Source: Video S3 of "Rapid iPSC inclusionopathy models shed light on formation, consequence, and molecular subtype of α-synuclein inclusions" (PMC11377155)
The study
The authors turn human iPSCs into cortical neurons with a piggyBac NGN2 transgene, make them express aggregation-prone α-synuclein, and follow the inclusions in living cells.

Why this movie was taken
To follow inclusions inside live neurons over time. The cells are most likely neurons expressing A53T α-synuclein tagged with sfGFP and exposed to α-synuclein preformed fibrils. Green is presumably α-synuclein-sfGFP; red is presumably LipidSpot 610, a neutral lipid dye. Inclusions may lie in cell bodies or along neurites. Single panel of live fluorescence, 20 frames. The printed clock runs from 0:00:00 to 0:11:32.578, so about 36 s per frame if evenly spaced. Scale bar 10 µm. No treatment is labelled in the frames.

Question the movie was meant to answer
How do the α-synuclein and lipid signals behave over these minutes, in position, shape and brightness, and relative to each other?

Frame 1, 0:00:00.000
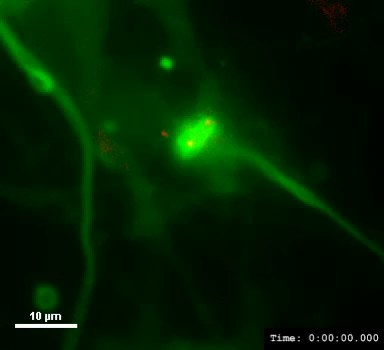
These are human neurons induced from iPSCs, most likely carrying A53T α-synuclein-sfGFP and seeded with preformed fibrils. α-Synuclein is normally a soluble presynaptic protein that binds curved, acidic membranes, including vesicles and, in other work, lipid droplets (PMC12703102). Fibril seeds can template it into aggregates, which may gather membranes and lipid or exclude them. The movie probes whether the aggregate and nearby neutral lipid, presumably marked by LipidSpot, are fixed together or moving and exchanging over minutes.

At the start, one neuron already holds a dense α-synuclein mass about 8 to 9 µm long, at the base of a tapering neurite and so probably in the cell body. The neurite carries dimmer, smooth signal, consistent with a remaining soluble pool. A neighbouring neurite is filled the same way and has one brighter swelling, which could be a small inclusion or a varicosity.

Two submicron lipid foci overlap the mass, one within it and one near its far end, while a third lies about 2 µm outside. A diffuse lipid haze also spreads across much of the mass and slightly past its edge. The haze could be membrane packed into the aggregate or ordinary membranes of the cell body; similar patches beside the neighbouring neurite, where there is no mass, favour the second. The foci could be embedded droplets or vesicles, or sit above or below the mass; one image cannot separate these. Whether they move with it should help.

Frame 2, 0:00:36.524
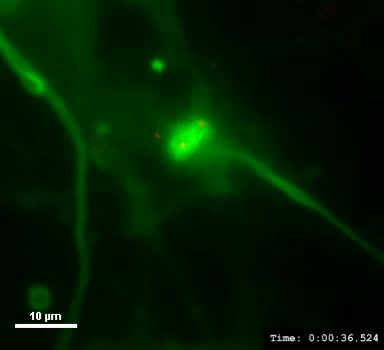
Over these 36 s the α-synuclein mass and its lipid foci keep their arrangement. Everything in the field, including the neighbouring neurite and the isolated α-synuclein body, shifts together by about 1.2 µm, so this is drift of the sample or stage, not transport. Relative to the mass, all three foci stay put to within roughly 0.3 µm. A freely moving vesicle or droplet would often travel farther in that time, so the foci are probably tethered or confined. The focus outside the mass is just as still, though, so stillness alone does not show that the other two are embedded.

The diffuse lipid signal falls by about 70%, equally over the mass and in the patches beside the neighbouring neurite, while the three foci lose about 30 to 40%. Lipid inside and outside the aggregate fading alike points to dye bleaching, or a small focus change, rather than lipid breakdown this quickly or a loss particular to the inclusion. The larger apparent loss of the haze is expected for weak signal falling below the display floor.

The neighbouring neurite's swelling now shows a brighter, curved edge beside a dimmer interior, already hinted at before. α-Synuclein may be lining or excluded from an enclosed organelle there, which makes a solid inclusion less likely.

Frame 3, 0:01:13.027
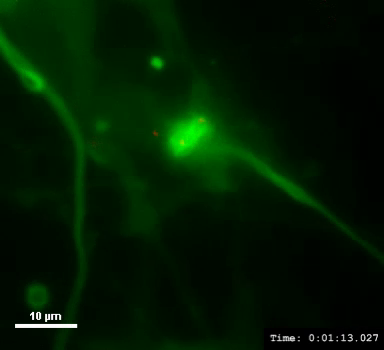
The α-synuclein mass again keeps its form, and its two overlapping lipid foci behave as if fixed to it. After removing another shared drift of roughly half a micron, their separation is unchanged to within about 0.1 µm. The lipid focus outside the mass may have shifted about 0.3 µm relative to them, but this is near the measurement limit. If such jostling continues, it would suggest that the overlapping foci are held more tightly, as expected for lipid trapped in or stuck to a dense aggregate.

The diffuse lipid signal has almost disappeared, both over the mass and in the patches outside it, while the compact foci persist on and off the aggregate. Bleaching of weak dye signal towards the display threshold still explains this better than lipid loss. α-Synuclein also looks slightly dimmer across the mass and neurites alike, by about 4%, so bleaching or a focus change is likelier than release from the inclusion.

The neighbouring neurite's swelling keeps its bright edge and dim interior, supporting a stable enclosed structure rather than passing cargo.

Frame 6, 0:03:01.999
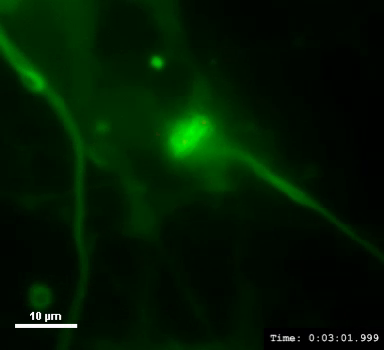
The α-synuclein mass stays compact and keeps its outline for another 109 s, with no visible sign of growing, splitting or dispersing, so its large-scale structure is stable over minutes. All three lipid foci creep about 0.3 to 0.5 µm in broadly the same direction relative to it, while their mutual spacings hold to within roughly 0.3 µm. Because the outside focus shares this shift, a changing offset between the two channels is likelier than droplets sliding through the aggregate. The earlier hint that the outside focus jostles more freely has not held up, so tighter holding inside the mass remains unproven.

All three lipid foci lose most of their signal. The outside focus keeps pace with the overlapping pair, or fades a little less, until 2:26 and then drops abruptly to about a tenth of its starting level by 3:02, when the pair still has about a fifth to a quarter. Bleaching probably explains the shared decline, and the small outside focus may also have slipped out of focus. An order of fading that switches within 36 s gives no basis for lipid protection by the inclusion.

The separate ring-shaped α-synuclein body shifts about 0.5 µm with the adjacent stretch of neurite, probably by passive sway.

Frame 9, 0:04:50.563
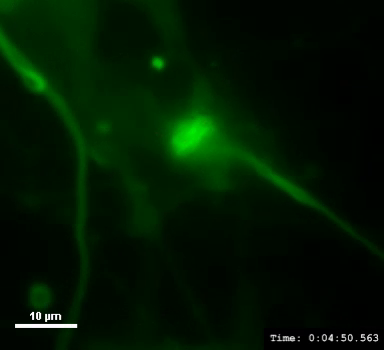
The α-synuclein mass remains a compact, stable body while the lipid signal in and around it drops to near the detection limit. The focus within the mass is almost gone by 3:38, while the one at its far end persists slightly longer. At 4:50 only faint traces remain, including one outside the mass. All three foci have fallen below about a twentieth of their starting level, so overlap with the aggregate brought no lasting advantage. None of the foci is seen leaving or merging, so bleaching, perhaps with defocus, remains likelier than lipid breakdown or export. The lipid may still be there, unseen.

Lengthwise streaks can now be picked out within the mass, as faint ridges about a micron apart. They could reflect bundled fibrils or material packed around membranes. They are not newly formed: much the same pattern was already present minutes earlier, with no less contrast, under brighter signal, so the aggregate is not being reorganised here.

The separate ring-shaped body's centre fills in slightly, probably through a focus shift rather than α-synuclein entry. The neighbouring neurite's swelling keeps its enclosed form.

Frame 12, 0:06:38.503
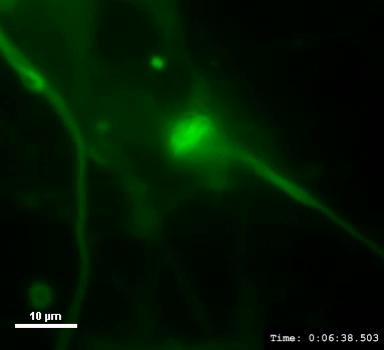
The α-synuclein mass behaves like a solid over these 108 s: its oblong outline and the lengthwise streaks inside it persist, apart from a shared drift of about 0.3 µm or less. A freely flowing droplet of this size would tend to round up and its internal pattern would blur, so the recurring streaks favour a fixed internal architecture. This fits fibril bundles or packed membranes but does not distinguish them. Individual α-synuclein molecules could still exchange with the soluble pool unseen; photobleaching recovery would be needed to test that.

Lipid signal is now effectively absent, so the movie can no longer report whether the lipid foci stay with the mass. α-Synuclein dims only slightly, by about 2 to 4% in both mass and neurites, with no sign of redistribution between them, so bleaching remains the simplest reading.

The neighbouring neurite's swelling keeps its rim and dim interior. The separate ring-shaped body's centre is again as dim relative to its rim as it was at 3:02, so its slight filling has reversed, as a passing focus change would do and steady α-synuclein entry would not.

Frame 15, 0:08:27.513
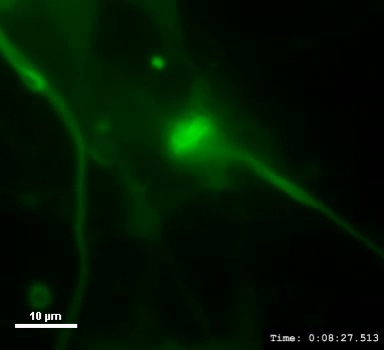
The α-synuclein mass stays in place as a fixed body for another 109 s, keeping both its oblong outline and its lengthwise streaks at essentially the same contrast. This adds to the case for a solid-like interior, without showing whether single molecules exchange.

Along the same neuron's neurite, the broad α-synuclein-filled thickening beyond the mass also stays put to within about half a micron. In rat hippocampal axons, tagged α-synuclein particles run at roughly 1.6 to 1.9 µm/s in bouts separated by frequent pauses (PMC2830200), so even one short run would carry such cargo several microns. A stationary thickening is therefore more likely a wider stretch of neurite filled with soluble protein than moving cargo, though molecules or small particles could pass through it unseen between frames 36 s apart.

The neighbouring neurite and the ring-shaped body beside it sway by a few tenths of a micron and partly return, which looks passive. The neurite's swelling keeps its enclosed form. Lipid signal remains absent, so its relationship to the mass can no longer be followed.

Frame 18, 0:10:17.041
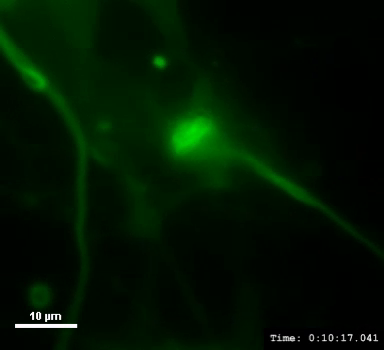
The α-synuclein mass still shows no remodelling over these 110 s. Apart from a shared drift of about 0.2 to 0.3 µm it keeps its outline, and its lengthwise streaks recur in the same places with the same contrast. That persistence supports a fixed interior, though not necessarily fixed molecules.

The compact, roughly 2 µm α-synuclein body about 13 µm away also keeps its shape and its distance from the mass to within a few tenths of a micron. It is neither approaching nor visibly exchanging material with the mass. It could be a small inclusion, a varicosity or neurite debris, since no process clearly connects to it.

The ring-shaped body keeps a faintly dimmer centre, 7 to 8% below its rim and essentially unchanged over the interval, so there is no progressive α-synuclein entry. The neighbouring neurite's swelling keeps its rim, and lipid signal remains absent.

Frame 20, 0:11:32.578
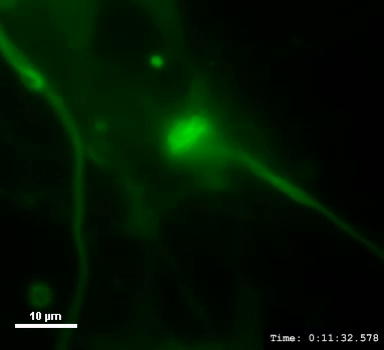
The α-synuclein mass ends the movie as the same compact body, neither spreading into the neurite nor breaking up. Its lengthwise streaks are still there in the same arrangement, and the neighbouring neurite's swelling keeps its bright rim and dim interior. Any slight loss of sharpness is only a few percent, as expected from small focus changes, and gives no sign of loosening fibrils or of α-synuclein filling the swelling.

The mass, the compact body near it and the upper neighbouring neurite shift about 0.4 to 0.7 µm the same way, but the ring-shaped body and the neurite beside it barely move. This is therefore not purely stage drift; the cell network probably flexes, carrying the mass passively.

Over 11.5 minutes, then, the aggregate is stable in shape and internal pattern, as expected for a solid-like inclusion, though molecular exchange remains untested. The lipid foci kept their approximate places while visible, then faded, probably by bleaching. Their early co-position is compatible with embedding or simple overlap, and the movie cannot decide between them.

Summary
These human neurons probably express A53T α-synuclein-sfGFP and were seeded with fibrils. Seeds can template soluble α-synuclein into aggregates that may gather or exclude membranes and lipid. At 0:00 one neuron already holds a dense, oblong α-synuclein mass at the base of its neurite, so the movie shows upkeep, not formation. Dimmer, smooth signal in the neurites suggests that soluble protein remains.

Over 11.5 minutes the mass keeps its outline, and its faint lengthwise streaks, detectable by 0:36 and clear at 4:50, recur to the end, as expected for a solid-like inclusion. It neither grows, splits nor spreads into the neurite. Small displacements are mostly shared, from drift and tissue flexing.

Two lipid foci overlap the mass and a third lies outside. They roughly keep their places while fading. Diffuse lipid signal, over the mass and in patches outside it, is almost gone by 1:13; only traces of foci remain at 4:50, and none by 6:38. α-Synuclein dims by roughly a quarter to a third in mass and neurites alike, so bleaching is likeliest for both signals. A companion movie from the same paper, taken at the same interval, shows the same progressive lipid fading in two adjacent neurons.

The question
The movie answers partly. For α-synuclein it is clear: position, shape and internal pattern hold from 0:00 to 11:32, with slow dimming and no visible redistribution. For lipid, only 0:00 to about 3:02 is useful. Two foci stay with the mass to within about 0.4 µm (0:00, 1:13, 3:02), but the outside focus is equally still, so co-movement does not prove embedding. Diffuse lipid over the mass at 0:00 resembles patches where there is no mass, so it does not show lipid gathered by the aggregate. One focal plane cannot exclude overlap in depth. By 4:50 the lipid signal is too weak to follow, and its fading does not show lipid loss. Molecular exchange, any effect of treatment, and the identity of the markers cannot be judged.

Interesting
The mass contains persistent lengthwise streaks, about a micron apart and only a few percent in contrast. They could be bundled fibrils or α-synuclein packed around membranes. I am fairly confident of the pattern, not its cause. The mass is also near nuclear size, so α-synuclein filling a nucleus or compact cell body is a less likely alternative. Correlative electron microscopy, a nuclear dye and phospho-S129 staining would separate these; photobleaching recovery would test molecular exchange.

The neighbouring neurite's swelling keeps a bright rim and dim interior throughout. α-Synuclein may be excluded from a large organelle, such as a lysosome or swollen mitochondrion, or may coat it. The neurite could instead be looped. Confidence is moderate; lysosomal and mitochondrial markers with z-stacks would test it.

A separate ring-shaped α-synuclein body about 4 µm across persists with a slightly dim centre, some 6 to 10% below its rim. It could be a detached bleb, a neurite seen end-on or a hollow inclusion. Confidence in its identity is low; a membrane dye, z-stacks and a viability dye would help.

